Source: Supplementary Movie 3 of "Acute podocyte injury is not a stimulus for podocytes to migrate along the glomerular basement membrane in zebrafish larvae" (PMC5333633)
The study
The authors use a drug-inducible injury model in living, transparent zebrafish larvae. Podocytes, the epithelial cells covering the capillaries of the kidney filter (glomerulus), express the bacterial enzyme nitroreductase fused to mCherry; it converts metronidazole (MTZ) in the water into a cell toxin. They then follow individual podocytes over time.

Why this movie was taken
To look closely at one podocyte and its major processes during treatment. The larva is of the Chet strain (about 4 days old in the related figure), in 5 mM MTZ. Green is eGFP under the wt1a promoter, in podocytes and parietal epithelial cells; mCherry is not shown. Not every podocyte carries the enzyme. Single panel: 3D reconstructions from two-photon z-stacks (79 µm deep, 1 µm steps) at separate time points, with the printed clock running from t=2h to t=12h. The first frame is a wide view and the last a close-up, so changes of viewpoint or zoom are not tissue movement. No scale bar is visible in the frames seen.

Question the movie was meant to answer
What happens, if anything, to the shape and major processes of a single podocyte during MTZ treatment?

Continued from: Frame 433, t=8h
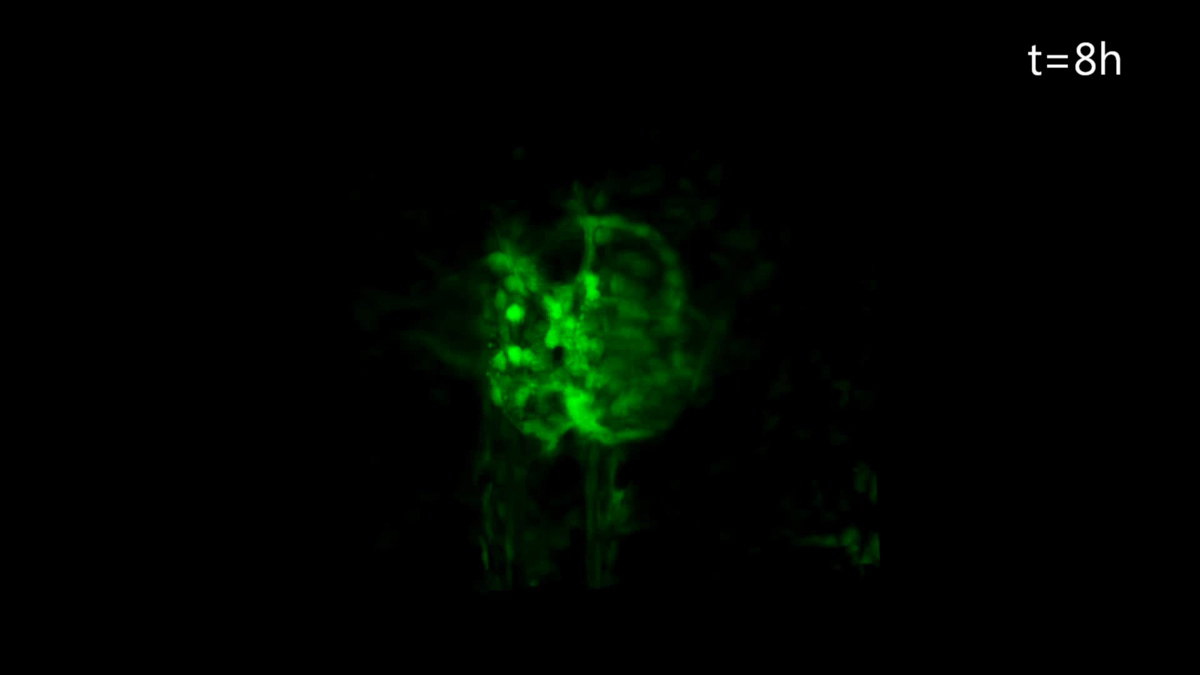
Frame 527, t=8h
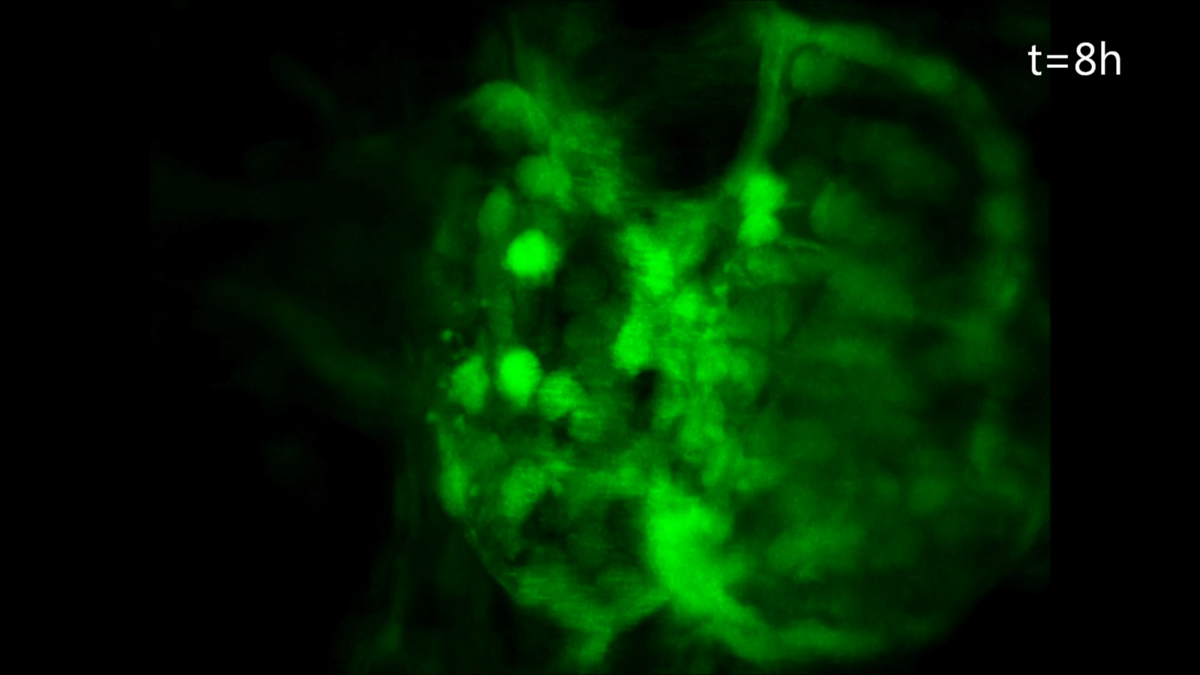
The clock still reads 8 h, so no podocyte has moved or grown within this volume; the closer view shows whole cell bodies but changed edges. The outermost cell of the cluster of three is still attached and eGFP-positive, but it has lost its remaining fan. Its outline looks compact, with at most a faint point where two projections still stood at 6 h. The loss that began on its capsule-facing side by 6 h has therefore spread round the cell.

Several small, round eGFP-positive beads now lie free just outside this cell, and others follow the tuft's edge nearby. No such beads lay beside this cell at 2, 4 or 6 h; the specks seen at 4 h were deeper in the tuft, near other cells. Their appearance together with the loss of the fan suggests that at least part of the processes broke up, or that this cell or a neighbour shed blebs. Tips on strands too thin to see remain possible. The cell is also dimmer than its middle neighbour, which could mean some loss of cytoplasmic eGFP, or simply a different depth.

The dim area beside the solitary round cell contains faint rounded outlines, so it may hold weakly expressing podocytes, not just the capillary loop I proposed.

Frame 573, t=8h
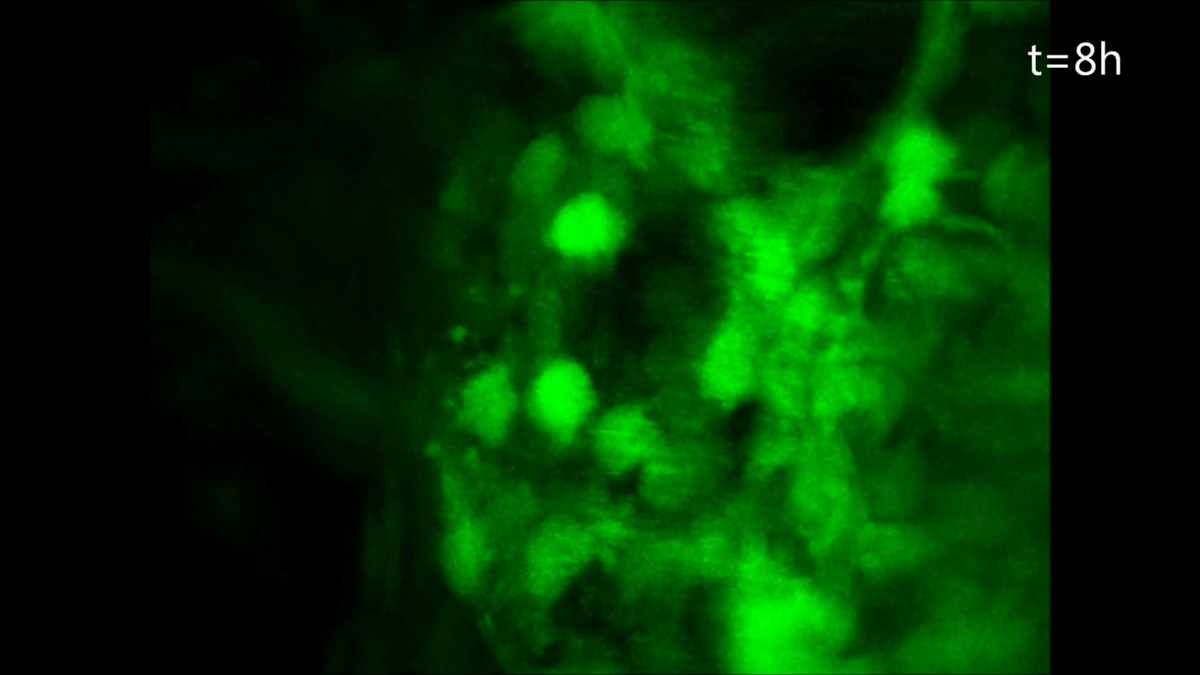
After 8 h in MTZ, the podocytes differ in how much of their extended shape they keep; the clock has not advanced, so none has moved or grown. The outermost cell of the cluster of three stays compact at this magnification, with a finely ragged edge and at most one short, faint wedge in place of the projections it had at 6 h. Poor resolution is an unlikely reason, because equally fine strands are sharp elsewhere in this same volume. Real loss of its projections is therefore the better reading. The beads beside it remain unconnected and lie on the sides from which projections used to extend, as remnants of those processes would, though shed blebs from this cell or a neighbour would look the same.

Across the core, fine strands extend from the lower part of the touching pair, one curving over a dim rounded cell. These are probably major processes, so the loss is not uniform across the tuft. Unequal enzyme expression could explain that, but mCherry is not shown.

A faint rounded outline is still just visible in the dim area beside the solitary round cell, as it was at 2 h and 4 h, so a weakly expressing cell there remains possible.

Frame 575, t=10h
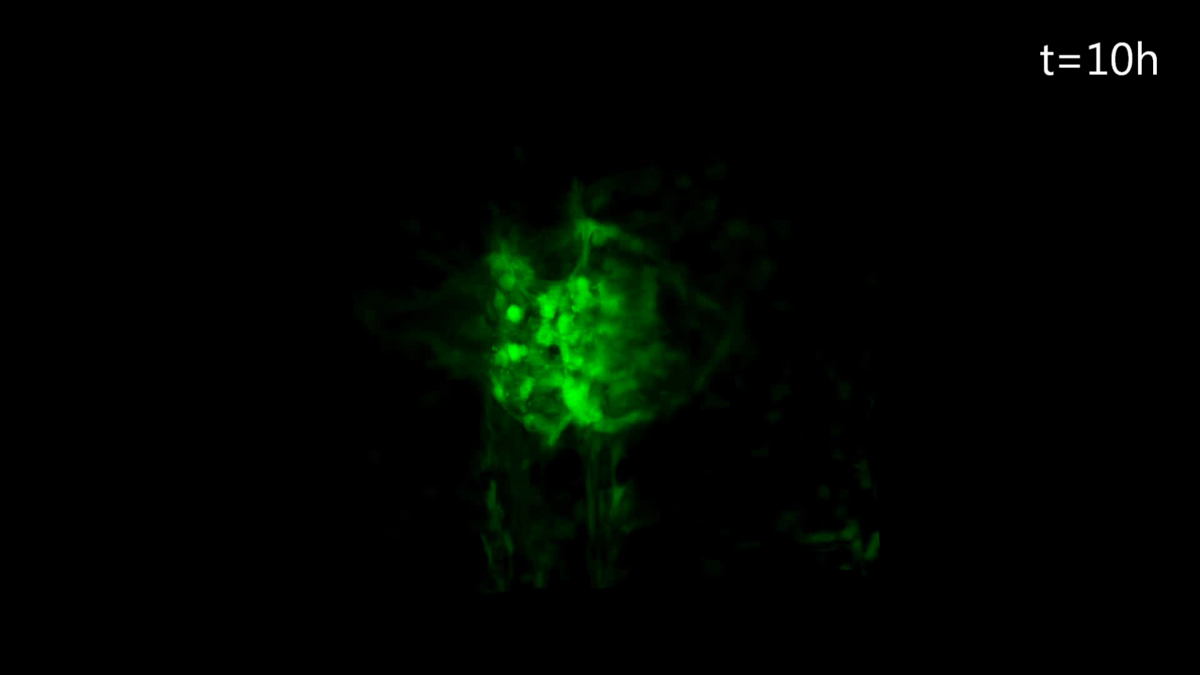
By 10 h in MTZ the dimmer half of the glomerulus has changed shape: a dark space now separates the tuft from the capsule wall on its lateral side. At 8 h a beaded row of probable parietal cells lay close around these podocytes there. Now the lateral part of that row is no longer in its old place. The tuft ends in a blunt edge, a gap about two or more podocyte widths across lies beyond it, and only a thin, faint wall is seen further out, toward the start of the tubule. This is probably Bowman's space widening. Filtrate could be entering faster across a damaged barrier, draining poorly, or filling room left by a shrinking tuft, and the movie does not show which. A small tilt of the larva could exaggerate the gap.

The recognisable podocytes are still near their old neighbours. The solitary round cell, the cluster below it and the small dark gap beside the core keep their relative order. Eight hours of imaging shows no long migration of these cell bodies over the capillaries. Their persistent eGFP also argues against membrane rupture.

Specks still line the tuft's outer edge by the cluster, so they are not a brief scanning artefact. The outermost podocyte's projections are unresolved at this scale.

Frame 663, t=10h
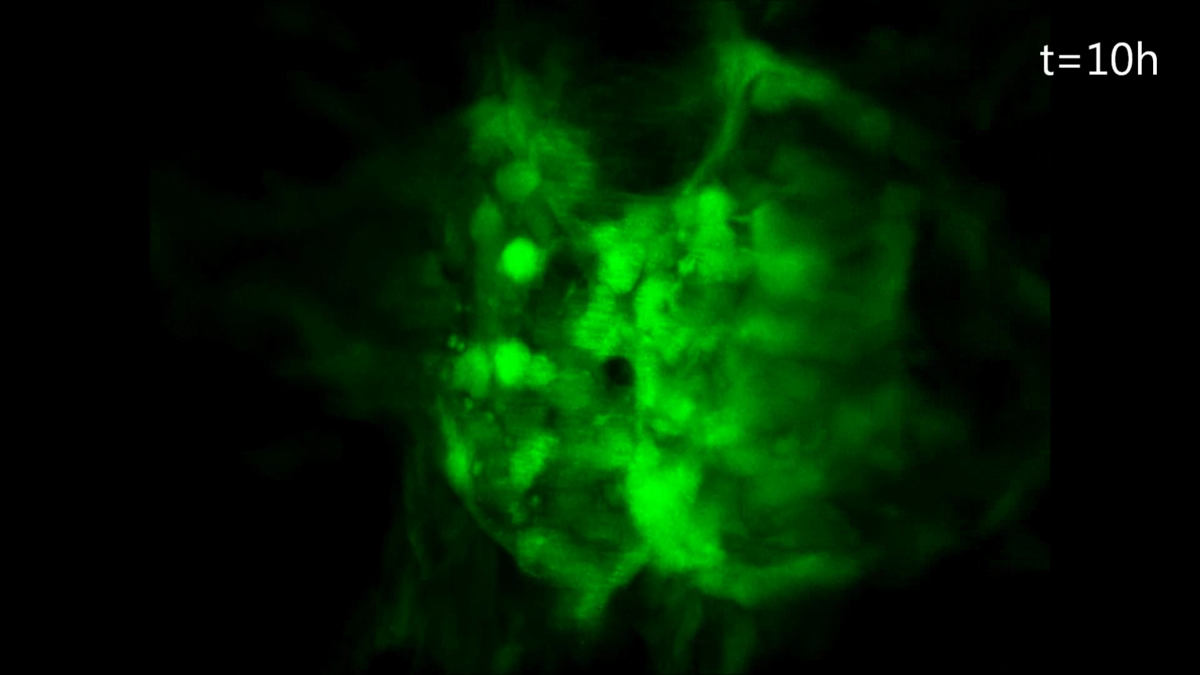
No time has passed at 10 h, so no podocyte has moved or grown within this volume, but the closer view shows the cluster of three packed more tightly than at 8 h. A clear gap then separated its outermost and middle cells; now the three cell bodies touch or nearly touch. The shift is only a fraction of a cell width, so it could be passive sagging once side processes are lost, pressure from the changing tuft, or partly a small tilt; it is not migration. The outermost cell is compact and, as at 8 h, lacks the fan it had at 4 h and partly at 6 h. It is also dimmer than its middle neighbour, which could reflect depth as easily as leaking eGFP.

Separate rounded specks lie just beyond it, and others sit lower in the tuft. Shed blebs or fragments fit their shape, but beaded processes remain possible.

The solitary round cell keeps a short strand toward the core, so injury or remodelling, if real, is uneven between podocytes. The dark gap beside the core is still open and round, so that probable capillary has not collapsed. Regular stripes across several cells are probably motion during scanning.

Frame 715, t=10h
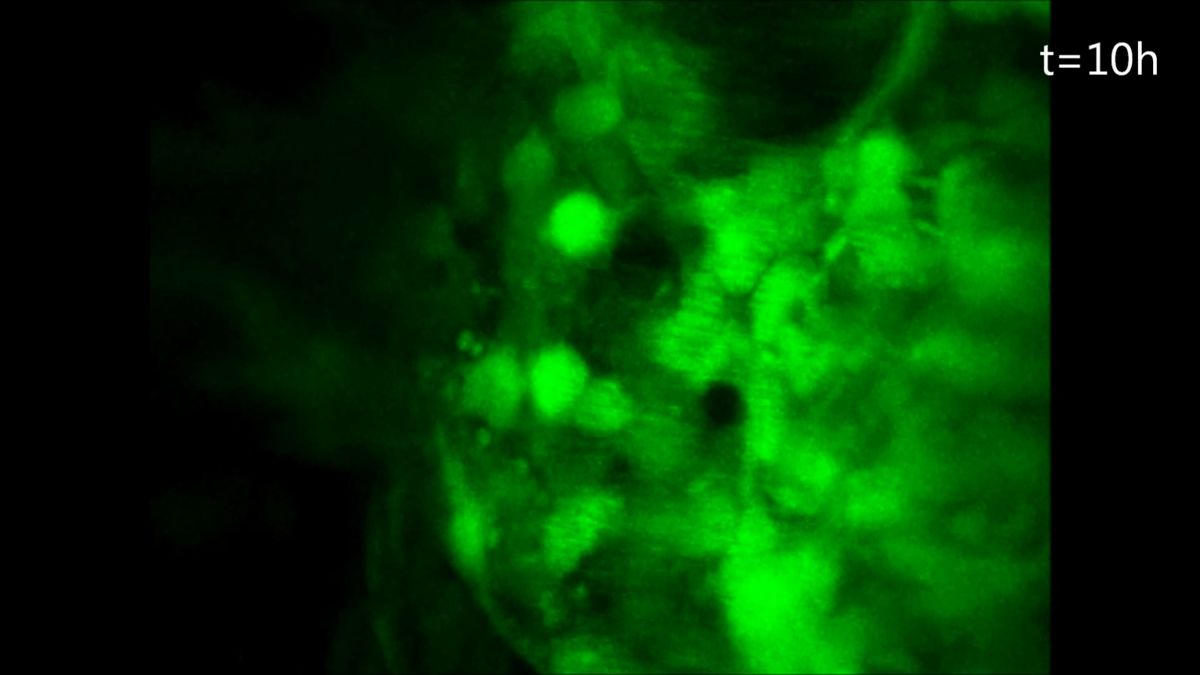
At 10 h in MTZ, the podocytes still differ in how much of their extended shape they keep. The clock has not advanced, so this closer view adds detail, not behaviour. The outermost cell of the cluster of three remains compact and shows no fan of projections, including on the side where a faint wedge was left at 8 h, so the loss that began by 6 h has not been reversed. The rounded specks just outside it sit in a small clump, with another on the opposite side of the cell. They have no visible strand to it, which fits shed blebs or fragments slightly better than process tips, though their source is unknown.

The innermost cell of that cluster seems to send a thin strand toward the core. Across the core, an upper cell is joined to its dimmer neighbour by two short, fine strands, probably processes. Loss of processes is therefore not general.

The space beside the solitary round cell is dark here, which fits a capillary lumen, but a pseudocyst, a fluid-filled expansion of the space beneath a podocyte, is also possible. Pseudocysts are described in larvae with this enzyme and drug (PMC7665694) and in injured rat glomeruli (PMC4264519).

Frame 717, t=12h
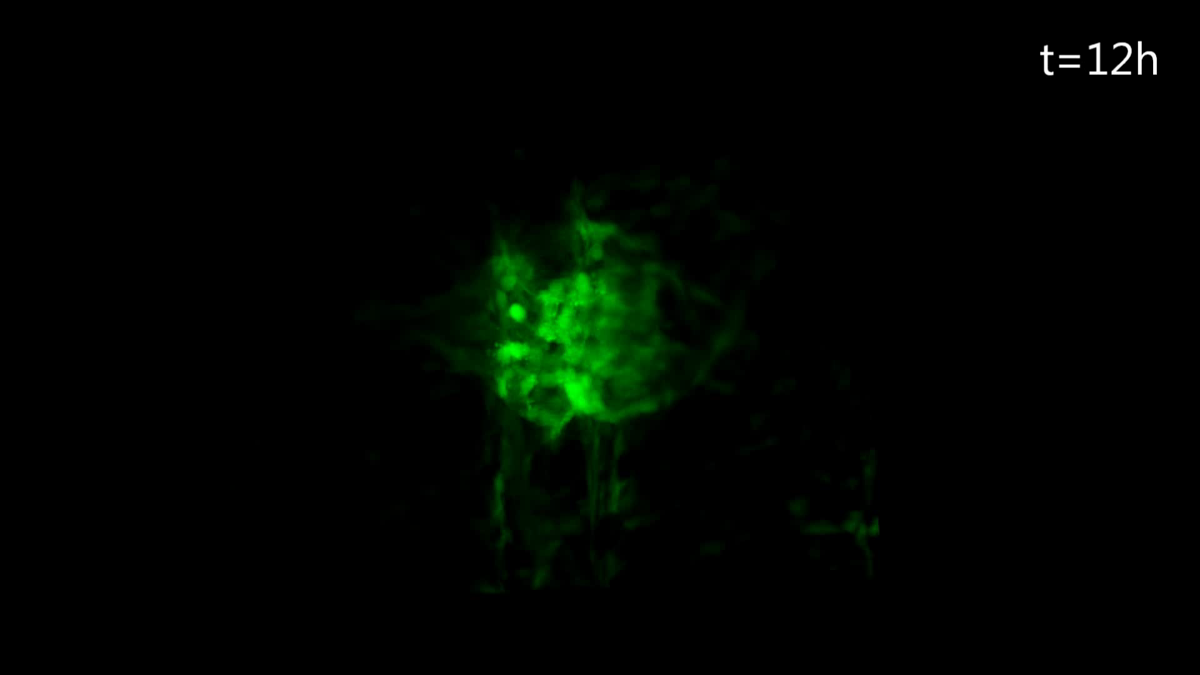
After 12 h in MTZ, the dark space between the dimmer half of the tuft and the capsule wall is still wide, so the change seen at 10 h has lasted. The tuft still ends in a blunt edge, well short of the thin outer wall. A persistent gap fits a widened Bowman's space better than a passing shift of the larva.

The podocytes we can recognise are still holding on to the glomerulus. The solitary round cell, the cluster below it and the small dark gap beside the core keep their relative order, so ten hours of imaging shows no long migration of these cell bodies. The round cell remains strongly eGFP-positive, so its membrane is probably intact; it either lacks the enzyme or has not been badly injured.

The lower tuft shows a dim, rounded region edged by eGFP-positive cells. It is not new: a dim region with a bright border has been there since 2 h. It could hold a capillary lumen, faint cells or fluid beneath podocytes, but its presence is not by itself a sign of injury.

Single processes are unresolved in this wide view, so it cannot show whether the outermost podocyte has regrown any.

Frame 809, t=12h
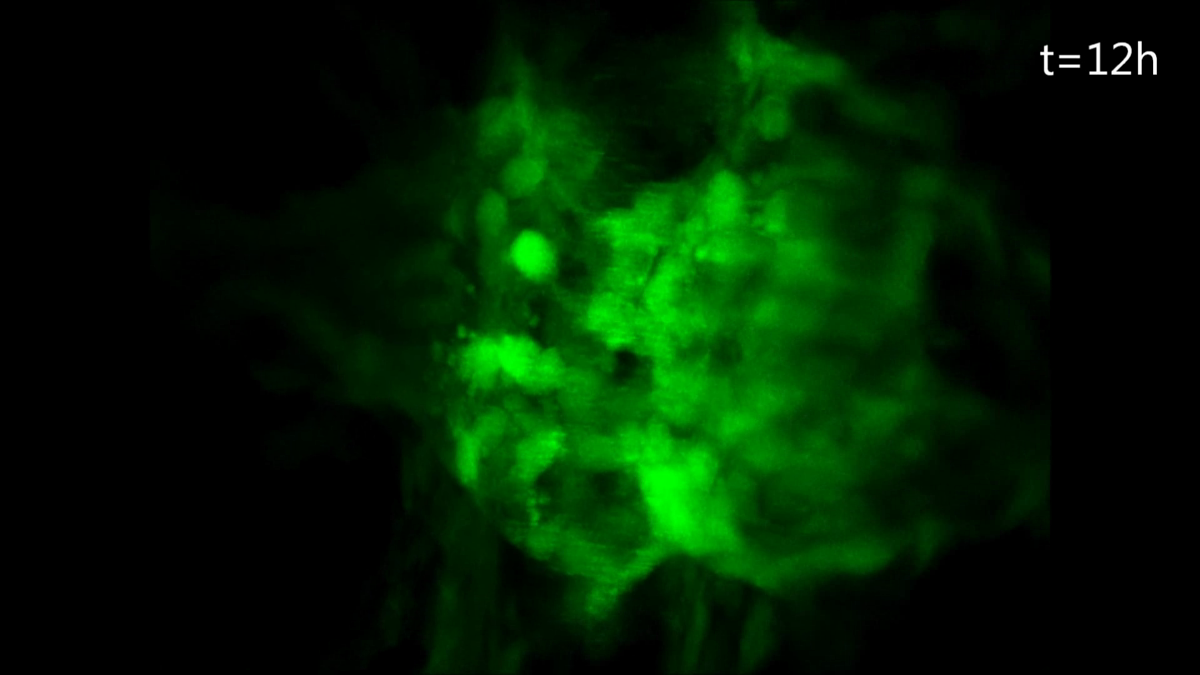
At 12 h in MTZ the podocytes are still attached, but the outermost cell of the cluster of three has not regained an extended shape. The clock has not advanced, so this closer view shows state, not movement. The three cells are in contact, as at 10 h, and at this magnification their borders are hard to see, so the cluster looks like one mass with a ragged outer margin and no fan of projections. Close packing and motion blur can explain that appearance, and it is not evidence of cell fusion. Loss of this cell's processes still fits, since it has now looked the same in three successive volumes.

Rounded specks still lie around its margin, and below the cluster a row of beads hangs from another cell along the edge of the dim lower region. The row could be a process breaking up, a beaded but intact process, or shed blebs.

The solitary round cell is smooth and strongly eGFP-positive, with no clear strand now. The dim lower region contains faint signal, so it may be partly dim cells rather than simply an open lumen or trapped fluid.

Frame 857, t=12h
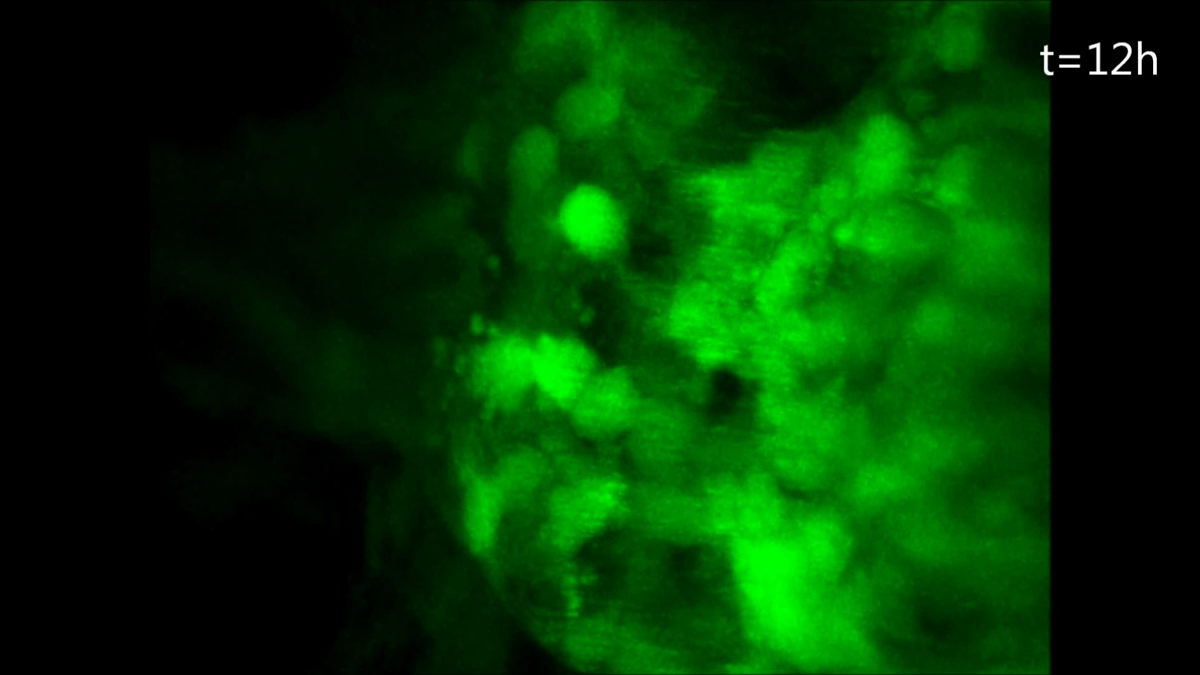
The podocytes are still in place on the tuft at 12 h in MTZ. The clock has not advanced, so this closer view only sharpens their state. The cluster resolves into three cell bodies in their original order, now touching where a clear gap separated the outer two up to 8 h. Horizontal smearing from motion may fill part of that gap. The outermost cell has a ragged margin with short points, but none of the long projections it had at 2 and 4 h. The capsule-facing process was the first to go, by 6 h, and none has visibly regrown. The softer image at 12 h could hide a very thin process, but not easily ones as strong as those at 4 h.

Beads lie beyond its outer margin and also between the cluster and the solitary round cell, so small fragments or blebs have now been present beside this cell in the 8, 10 and 12 h volumes. The bead row below still hangs in line from one cell, which favours a beaded or fragmenting process over scattered blebs. Neither its cause nor that cell's enzyme status is known. The probable capillary gap by the core remains open.

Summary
Podocytes cover the glomerular capillaries and send out major processes whose foot processes form the filtration slits. MTZ should poison the nitroreductase-carrying podocytes from within. At 2 and 4 h, the outermost podocyte of a cluster of three held several thin projections, leaving in nearly the same directions at both times, so they were stable and probably major processes. By 6 h its capsule-facing projection had shrunk to a stub while others remained. By 8 h the rest of the fan was gone apart from a faint wedge, small round eGFP-positive beads lay free beside the cell, and its eGFP was lower than its neighbour's. At 10 and 12 h it had only a ragged margin. By 10 h the cluster's cells had packed together until they touched, and a dark space, probably a widened Bowman's space, had opened between the dimmer half of the tuft and the capsule wall; it persisted at 12 h. Other podocytes still had apparent processes at 8 and 10 h. The recognised cell bodies stayed on the tuft in the same order, shifting by less than a cell width, so shape changed without evident detachment or migration. mCherry is not shown, so this cell's enzyme status is unknown.

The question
The movie answers this. The outermost podocyte lost its major processes stepwise, from between 4 and 6 h to about 8 h, and did not visibly regrow them by 12 h, while its cell body stayed in place. The 2 and 4 h close-ups show the full fan, 6 h a partial one, and 8, 10 and 12 h the compact cell. I am fairly confident of the loss, because fine strands on other cells are still sharp in the 8 h volume. I am less sure how far it was retraction and how far breakage. Foot processes are unresolved. In the study's companion movies, an enzyme-negative larva in the same drug keeps stable podocytes, signal and capsule, whereas another enzyme-carrying larva dims, opens a similar gap and loses podocytes over 24 h. That argues for enzyme-dependent injury rather than the drug or imaging alone, although the control does not follow single processes.

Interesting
First, beads appear beside the outermost cell as its fan disappears, and at 12 h a row hangs from another cell. The first process vanished without leaving beads nearby, so withdrawal may come first and fragmentation or blebbing later. Confidence is moderate to low. Imaging membrane-targeted GFP with annexin V every few minutes from 4 to 9 h would separate these.

Second, the dark space beside the capsule wall opens between 8 and 10 h, after the observed podocyte had lost its processes. Filtrate may be crossing a leaky barrier faster than it drains, the outflow may be blocked, or the tuft may be shrinking. Confidence is fairly high that the space is new, though tilt could exaggerate it, and low for the cause. Fluorescent dextran in the blood, with the tuft and capsule volumes measured in each stack, would test it.

Third, neighbouring podocytes differ: one loses its fan while others keep processes to 10 h. Enzyme dose could explain this, as could differences in resilience. I am fairly sure of the difference, not its cause. Measuring mCherry per cell, with processes traced in MTZ-treated enzyme-negative siblings, would test it.

